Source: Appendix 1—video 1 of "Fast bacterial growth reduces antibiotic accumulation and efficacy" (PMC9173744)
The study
The authors hold live bacteria in narrow microfluidic channels (about 1 µm wide, 20 µm long, joined to a main chamber that supplies the medium), flow in fluorescent antibiotic derivatives, and follow each cell by time-lapse bright-field and fluorescence microscopy at 37 °C.

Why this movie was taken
To compare a gram-negative and a gram-positive species given the same probe. Top panel: E. coli (BW25113 in the methods); bottom panel: S. aureus (ATCC 25923). After 2 h growth in LB, roxithromycin-NBD (a macrolide that targets ribosomes, tagged with a small green fluorophore; spelled NDB in the caption) is added at t=0 at 46 µg/mL, in M9 minimal medium. Bright-field shows the cells and channels; in fluorescence images, signal reports the probe. Methods give one bright-field and one fluorescence image every 5 min. The printed clock runs from 0 to 11772 s; scale bar 5 µm. The S. aureus panel is black in the last frame; it is not stated whether its recording has ended. How the two image types are combined is also not stated.

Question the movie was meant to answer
Does the probe accumulate in individual cells of each species, when, and how alike are the cells?

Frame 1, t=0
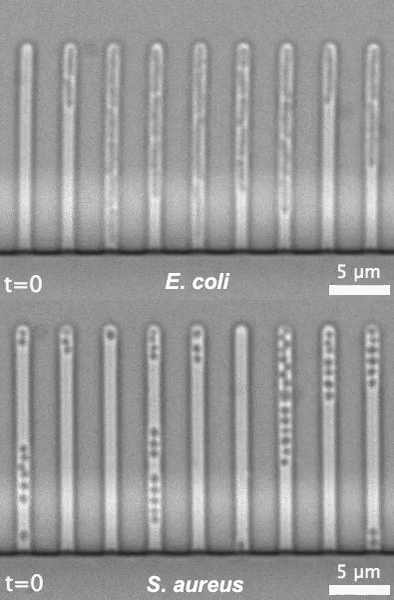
Two bacteria with very different envelopes are about to meet the same ribosome-targeting probe. The E. coli rods lie end to end in eight of the nine channels, from one or two cells to nearly full files. The S. aureus cocci, each just under 1 µm across, sit singly, in short rows or in staggered packing where a channel is crowded, as expected of cells that divide in changing planes.

Growing cells of both species depend on ribosomes, which macrolides block at the peptide exit tunnel. To reach them, roxithromycin-NBD must diffuse up the channel from the main chamber, probably within seconds, then cross the envelope. In E. coli that means an outer membrane whose porins generally exclude molecules this large, then the inner membrane, against efflux pumps such as AcrAB-TolC; both barriers contribute to intrinsic macrolide resistance [PMC11304742]. S. aureus has a thick but porous wall and a single membrane, so faster uptake is a reasonable expectation. In earlier broth tests a roxithromycin-NBD probe inhibited this S. aureus strain at 1–4 µg/mL but an E. coli strain only at 64 µg/mL or more [PMC8341779], so 46 µg/mL may well leave E. coli able to grow.

This bright-field view shows where the cells are, but says nothing about probe inside them. Two hours in LB should have left the cells metabolically active, though one frame cannot show growth, and the switch to M9 may slow it.

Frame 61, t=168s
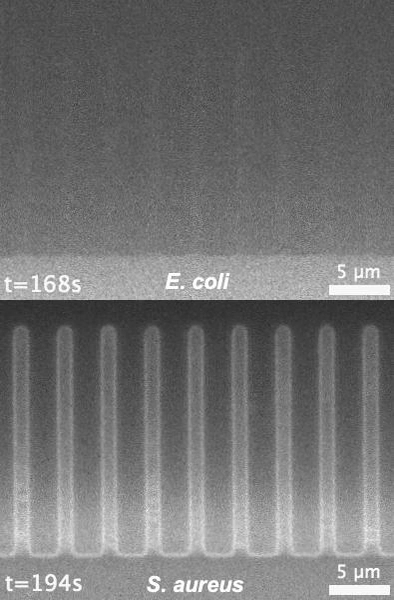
The probe has reached the channels holding S. aureus by 194 s, and these cells are already just distinguishable from the drug around them. Fluorescence at t=0 shows no channel or cell in either species, so this is the true uptake baseline. At 194 s all nine S. aureus channels have lit up to their closed ends, including the one that held almost no cells, so most of this signal is roxithromycin-NBD in the medium. The brighter outline also follows the chamber edge where there are no cells, so it probably reflects probe adsorbed to the device walls.

Stretches that contain cocci, such as the crowded seventh channel, the eighth file and the pair at the mouth of the ninth, are about 5% brighter than cell-free lumen at the same depth. Individual cocci cannot yet be resolved. The small excess could be the first drug crossing the membrane and binding ribosomes, or simply drug sticking to the envelope.

The E. coli field is essentially unchanged at 168 s, with no channels or rods distinguishable from background. That cannot be credited to the outer membrane or efflux, because drug delivery may be later here.

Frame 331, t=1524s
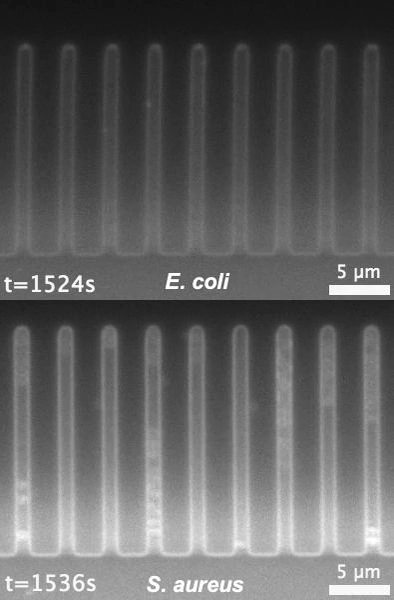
S. aureus cells throughout the field now hold more probe than their surroundings, a small excess that appears in all files within minutes of each other. It grows clearly after about 870 s. Bright, roughly coccus-sized patches mark the mouths of three channels, and by 1026–1213 s paler stretches with sharp ends fill the cell-bearing parts of the others, about 7–20% above cell-free lumen and still rising at 1536 s. Roxithromycin-NBD has probably crossed the membrane and been retained on ribosomes, although envelope binding would look similar. Cell-to-cell differences are already present; diffusion along 20 µm takes only seconds, so permeability, efflux or ribosome content may vary. Glare from the chamber exaggerates brightness near the mouths.

Some cocci have also moved. In the first channel the pale stretch now marks a longer file at the closed end, where only two cells sat at the start, and the cluster nearer the mouth has thinned; the ninth file is about 2.6 µm longer, from division or arriving cells.

E. coli now clearly has drug around it: its channels are faint at 338 s and bright by 508 s. No rod stands out by 1524 s; only thin dark gaps between neighbours betray the files, so the rods are about as bright as the medium. This fits limited entry plus efflux, without separating them. The later dimming affects chamber and channels together, so it is not cellular.

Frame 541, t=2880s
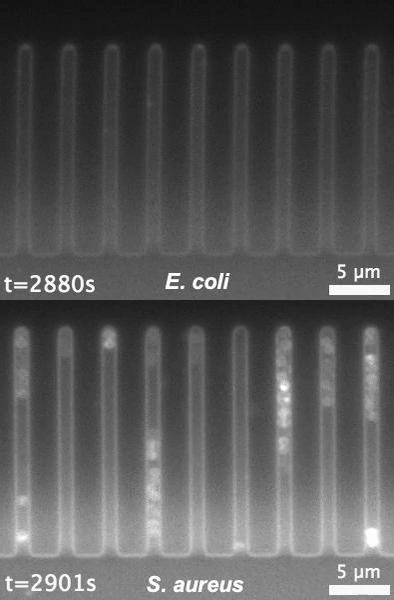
S. aureus cells are now loading the probe strongly, but each on its own schedule. In the crowded seventh channel the pale stretch resolves into separate coccus-sized sources, several of which brighten steeply between 2218 and 2901 s. Cells at the closed end of the third channel and a few deep in the ninth take off over the same period, others in the ninth lag, and cells in the second and fifth remain pale. The brightening cells outgrow a medium signal that stays steady or dims, so more drug outside is not the cause.

A coccus in the first channel gives a natural test of position. Between 2048 and 2218 s one moderately loaded source vanishes near the mouth and one appears about 7.5 µm deeper, at the end of the closed-end file, still roughly 20% above the lumen. The signal probably travelled with the cell, so chamber glare explains little.

The delayed, rapid rise suggests each cell crosses some threshold, perhaps failing efflux or a membrane turning leaky. Growing ribosome binding is possible too, and NBD also brightens in hydrophobic surroundings, so intensity may not track drug amount exactly.

E. coli rods are still elongating slowly: the thin dark gaps between neighbours in several files creep another 0.2–0.4 µm toward the mouth, while adsorbed specks stay put. None concentrates the probe above its surroundings by 2880 s, so what enters has not stopped growth.

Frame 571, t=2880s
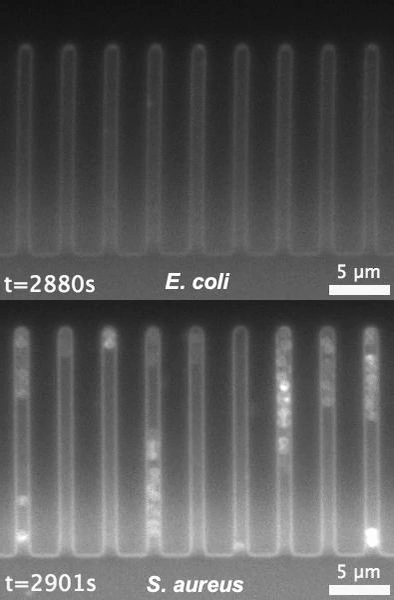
Neither species has visibly changed, because no time has passed: both clocks repeat (2880 s for E. coli, 2901 s for S. aureus) and the same cocci have the same brightness. The stillness therefore cannot be read as S. aureus uptake levelling off. It still shows how unequal the cocci are at one instant, with very bright cells beside much paler ones in the crowded seventh channel, although all are probably bathed in similar drug.

In E. coli, channels full of rods look almost the same as the one that held no cells at the start. The faint dark gaps between neighbours persist, so the rods are still in place, and they hold about as much signal as the medium, neither standing out nor casting dark outlines. Out-of-focus light above and below the cells may hide a modest deficit. What the movie supports is that E. coli is not visibly concentrating roxithromycin-NBD above its surroundings; it does not show that the probe is excluded.

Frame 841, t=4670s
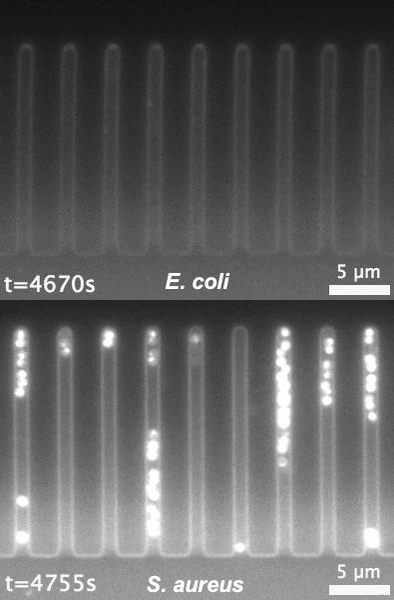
Most S. aureus cells have now entered the steep loading phase, so their differences lie largely in when uptake takes off. The middle of the crowded seventh channel is intensely bright by 3397 s and its outer cells follow. In the eighth, a pair near the closed end stands out by 3736 s and others nearer the mouth keep pace, but the cocci between them stay pale to about 3750 s, climb slowly, and steepen only after about 4246 s. Those late cells had bright neighbours on both sides, so drug supply cannot explain the delay.

Cells in the second and fifth channels, pale until now, brighten from about 4246 s, the fifth still weakly and in only one of its cells. A long pale phase followed by a rise fits a threshold, perhaps drug-stalled ribosomes no longer renewing efflux or membrane proteins, though this is a guess. The brightest cocci saturate the display, hiding any plateau.

E. coli has largely stopped growing: the gaps between neighbouring rods, which had crept toward the mouth, hardly move after about 3500 s. Accumulation still lags behind. Only the closed-end rod of the third channel may be edging above the matching depth of the cell-free channel, by roughly 10% from 4500 s. So growth stops before most rods visibly load, whether through M9 or through drug too dilute to see.

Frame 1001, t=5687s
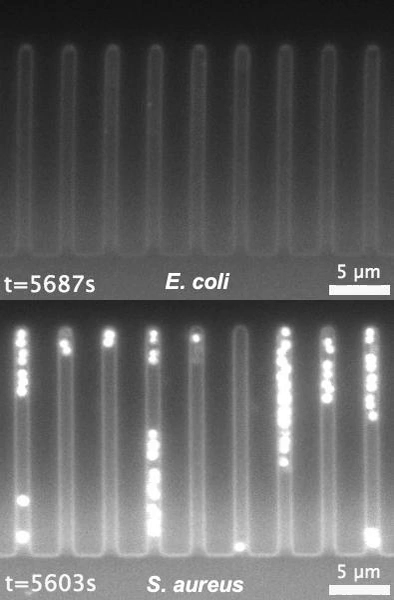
The late-loading S. aureus cells are catching up, while a minority still holds the probe only slightly above the medium. The lone bright coccus in the fifth channel, the pair in the second and the last bright cell toward the mouth in the seventh all brighten progressively between 4755 and 5603 s, and dimmer members of the first channel's file nearly match their neighbours by about 5264 s. The surrounding medium stays steady, so these cells are still gaining signal. Display saturation makes the population look more uniform than it may be.

Pale, probably cell-filled patches persist at the closed ends of the second and eighth channels, below the bright coccus in the fifth, below the top pair in the ninth and at the mouth end of the seventh file. Those in the fifth are creeping up, to nearly 30% above the lumen. These may be cells that still limit entry or export the drug, or have few available binding sites.

The cocci keep their arrangement with no clear divisions, consistent with translation arrest, though M9 alone could slow growth.

E. coli is only beginning: by 5687 s the closed-end rods of the third and sixth channels are nearly a fifth brighter than the same depth of the cell-free channel and the seventh's about a tenth, while most others match the medium.

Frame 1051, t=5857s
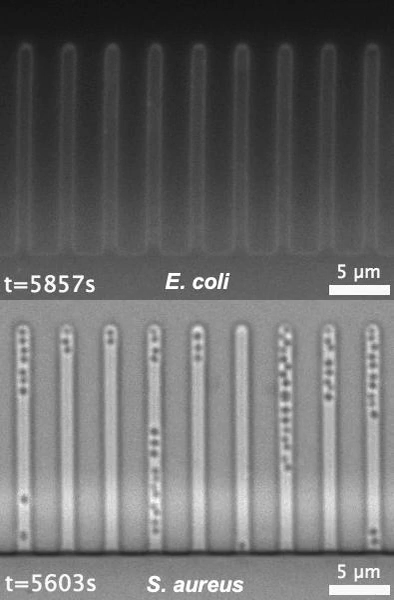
The S. aureus clock stays at 5603 s, so no further uptake can be read here. The switch to bright-field instead shows which cells are present, and it confirms that some intact-looking cocci are taking up little probe. The fifth channel holds three cocci of similar size and contrast, yet only the one nearest the closed end was strongly fluorescent; the pale stretch below it is therefore two weakly loaded cells, not an empty lumen. The second channel also has three, of which the closed-end one was pale, and a coccus lies beyond the last bright cell at the mouth end of the seventh file. The ninth has cocci across the pale gap below its top pair, and the eighth's closed-end patch probably matches a cell too, though crowding makes this less certain.

The bright cocci remain compact, dark bodies, so strong loading has not caused obvious lysis. This does not exclude a subtler membrane leak. Pale cells probably differ internally, in entry, efflux or binding, rather than in visible shape.

E. coli changes little to 5857 s. The closed-end rods of a few channels, clearest in the sixth, remain slightly above the medium, and most others are still hard to tell from it.

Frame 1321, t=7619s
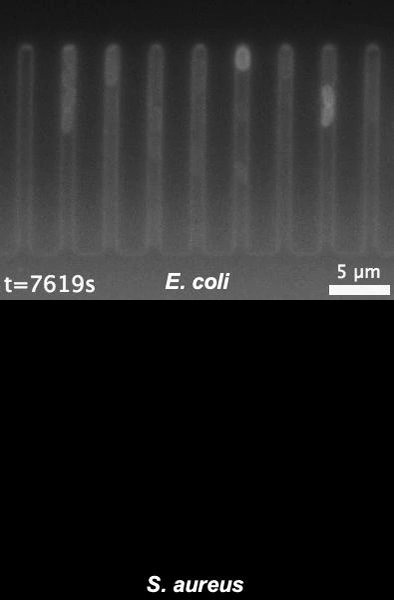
E. coli cells are now clearly concentrating the probe above the medium, much later than S. aureus and just as unevenly. The cell at the closed end of the sixth channel strengthens from about 6704 s and is bright by 7113 s. A rod-like region in the eighth creeps up from about 6365 s, stays faint through 7453 s, then jumps by 7619 s, within a single interval between images; it has the pinched outline of two joined halves, and both brighten together. Cells in the second channel rise more smoothly, by about half between 7113 and 7619 s. Others, as in the third, are climbing slowly, and the cell-free first channel shows nothing beyond its walls.

The medium changes little, so individual envelopes or efflux capacity probably differ. The abrupt jump could be a membrane turning leaky or efflux failing; the slower rises could be gradual entry and ribosome binding. Both remain guesses.

The files are no longer lengthening: the ends of the loaded files in the second and eighth channels sit well beyond where they lay at the start and then hold still. Loading thus becomes visible in cells that have already stopped growing. The black S. aureus panel says nothing about those cells.

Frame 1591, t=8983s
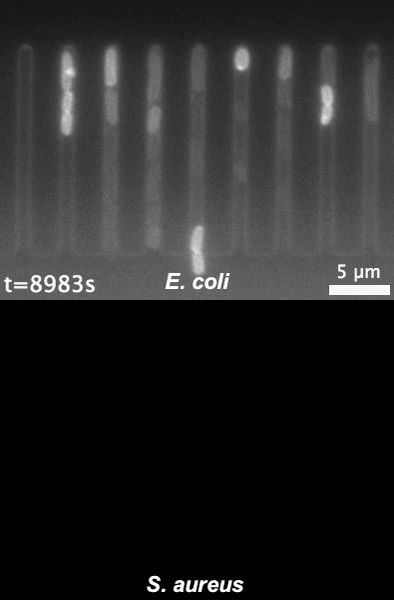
Individual E. coli cells are switching one after another into rapid loading, while others gain roxithromycin-NBD only slowly. The eighth-channel pair brightens further by 7790 s. In the second channel, rods stay moderately bright through 7960 s and then jump together by 8129 s. The pair straddling the fifth channel's mouth is barely visible at 8637 s, clear at 8814 s and bright by 8983 s. The sixth's end cell, loaded early, goes on gaining, by nearly half over this interval. The closed-end cell of the third steepens after about 8298 s, and those of the fourth and seventh follow more gradually.

The medium and the cell-free first channel are roughly steady, so the jumps probably reflect abrupt loss of an entry or efflux barrier. Paired halves brighten together, perhaps because they are still joined or are sisters sharing a physiological state. Signal inside bright cells is patchy or rim-weighted, as envelope binding or ribosomes displaced by the nucleoid could produce. The rods keep sharp outlines, without obvious lysis.

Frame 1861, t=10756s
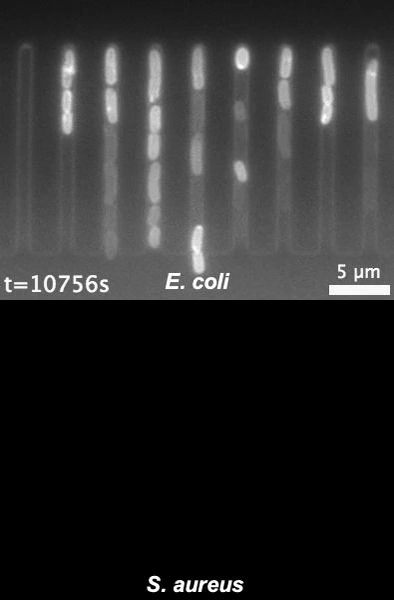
Many E. coli cells now hold roxithromycin-NBD well above the medium, as slow loaders steepen and catch up, though onset still differs between neighbours. In the fourth channel the file fills unevenly: the upper cells lead, and those nearer the mouth, closest to the drug supply, steepen only after about 9830 s. The sixth channel's lower cell strengthens from about 9661 s and is bright by 10417 s, while the one above it stays faint. The eighth channel's end cell climbs steadily from about 9322 s and catches up with the pair beside it by about 10417 s, nearly 3000 s after their jump. Lower cells in the third and seventh still lag.

The cell-free first channel barely brightens, so this is cellular uptake. Rapid and slow loaders are not sharply distinct; a slow leak may progressively fill ribosomes or weaken efflux until accumulation accelerates, though this is a guess. The earliest strong loaders, in the second and eighth channels, change little, perhaps near a plateau.

The file ends and the gaps between rods stay put, so there is no obvious growth or division, consistent with blocked translation or limitation by M9.

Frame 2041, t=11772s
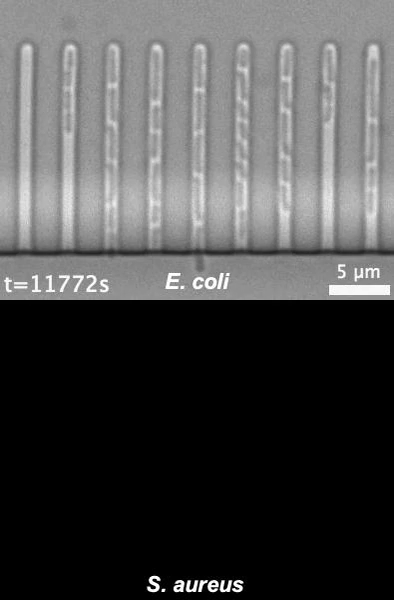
E. coli's slower loaders keep gaining roxithromycin-NBD to the last fluorescence view at 11772 s, so uptake across the population is still incomplete. The mouth-side cells of the fourth channel now nearly match the rest of their file, and cells in the middle of the fifth, lower in the third and third from the end in the seventh strengthen, while the medium and the cell-free first channel stay dim.

The switch to bright-field, also at 11772 s, confirms that the first channel is empty and reveals rods that barely load. The sixth channel holds several beside its three visible sources, and the ninth has two below its bright cell, only about 20% above an empty lumen when loaded rods reach two to three times that background. They look as intact as loaded rods, so the difference is probably in permeability, efflux or binding. Earlier work with a roxithromycin-NBD probe also reported E. coli that took up none beside strongly loaded neighbours [PMC8341779].

Both species thus accumulate the probe cell by cell, S. aureus with a clear excess by about 1000 s but E. coli only after about 6000 s, apart from a few faint forerunners. This is consistent with the extra outer-membrane barrier and efflux, though neither was tested here.

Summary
Roxithromycin-NBD must cross each cell's envelope to reach ribosomes, and the two species let it accumulate on very different schedules. The probe was in the medium around S. aureus by 194 s and around E. coli by 508 s. S. aureus gained signal in two stages. Cell-filled stretches were about 5% above cell-free lumen at 194 s and 7–20% above by 1026–1213 s, in all files at nearly the same time. Individual cocci then loaded steeply from about 2200 s, each at its own moment, and most were saturated on the display by 5603 s, though a few intact-looking cocci stayed pale. E. coli showed only faint excess in a few closed-end rods from about 4500–5700 s and no strong loading until after 6500 s. Its rods then brightened one by one or in pairs, some within one interval between images, and loading was still incomplete at 11772 s. Cell-free lumen never brightened similarly, so cells retained the signal. A long quiet phase followed by a rise suggests that a slow leak eventually overwhelms entry or efflux barriers, probably helped by the outer membrane in E. coli; none of this was tested. E. coli files lengthened early, crept on slowly, and had largely stopped by about 3500 s, so growth ended before visible loading.

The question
Both species accumulate the probe, S. aureus much earlier, and cells within each species differ strongly. The movie answers this clearly for order and heterogeneity, but only partly for amounts. At 2880/2901 s, cocci load while no rods stand out; at 7619 s, a few rods are bright beside faint ones. Bright-field at 5603 s (S. aureus) and 11772 s (E. coli) shows that weakly fluorescent regions contain cells. Supply does not set the order: in the paper's companion movie vancomycin-NBD labels S. aureus files from the mouth inward, whereas here deep cells often load before those nearer the mouth. Earlier work with a roxithromycin-NBD probe found the same species order, with near-simultaneous onset in another S. aureus strain and a long, variable lag in E. coli [PMC8341779]. Saturation, possibly different display scaling and NBD's environment-sensitive brightness prevent comparison of drug content. The S. aureus recording probably ends at 5603 s, as it does in the companion movie, so its pale cells may be late rather than permanent low accumulators. One field per species limits generality.

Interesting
1. E. coli stopped growing before it visibly loaded. The second- and eighth-channel files gained about 2.3 and 1.6 µm overall; in the ninth, the file end moved about 2.6 µm by 677 s and 0.9 µm more by about 3500 s, then held still. I am confident of the arrest, less so of the early lengthening, since cells may have arrived. The dose lies below the reported broth inhibitory concentration for an E. coli strain [PMC8341779], so M9 may have stopped growth, and stopped growth may then have favoured accumulation by ending dilution and renewal of defences. Delivering the probe in LB and in M9, with M9 alone as control, while tracking each cell's elongation and fluorescence, would test it.

2. Adjacent E. coli halves load together, as in the eighth channel at 7619 s. Sisters may inherit similar porins, pumps or ribosomes, or may still share one compartment. I am moderately sure of the pairing, but it rests on few examples. Lineage tracking plus a membrane dye, comparing sisters with unrelated neighbours, would separate these.

3. Some cells barely load beside bright ones: two of three cocci in the fifth channel at 5603 s, and several sixth-channel rods at the end. They may be low accumulators or simply late; the two cocci were still creeping upward. I am confident of the difference, not the cause. Longer imaging, efflux inhibition, a ribosome reporter and regrowth after washout would test it.

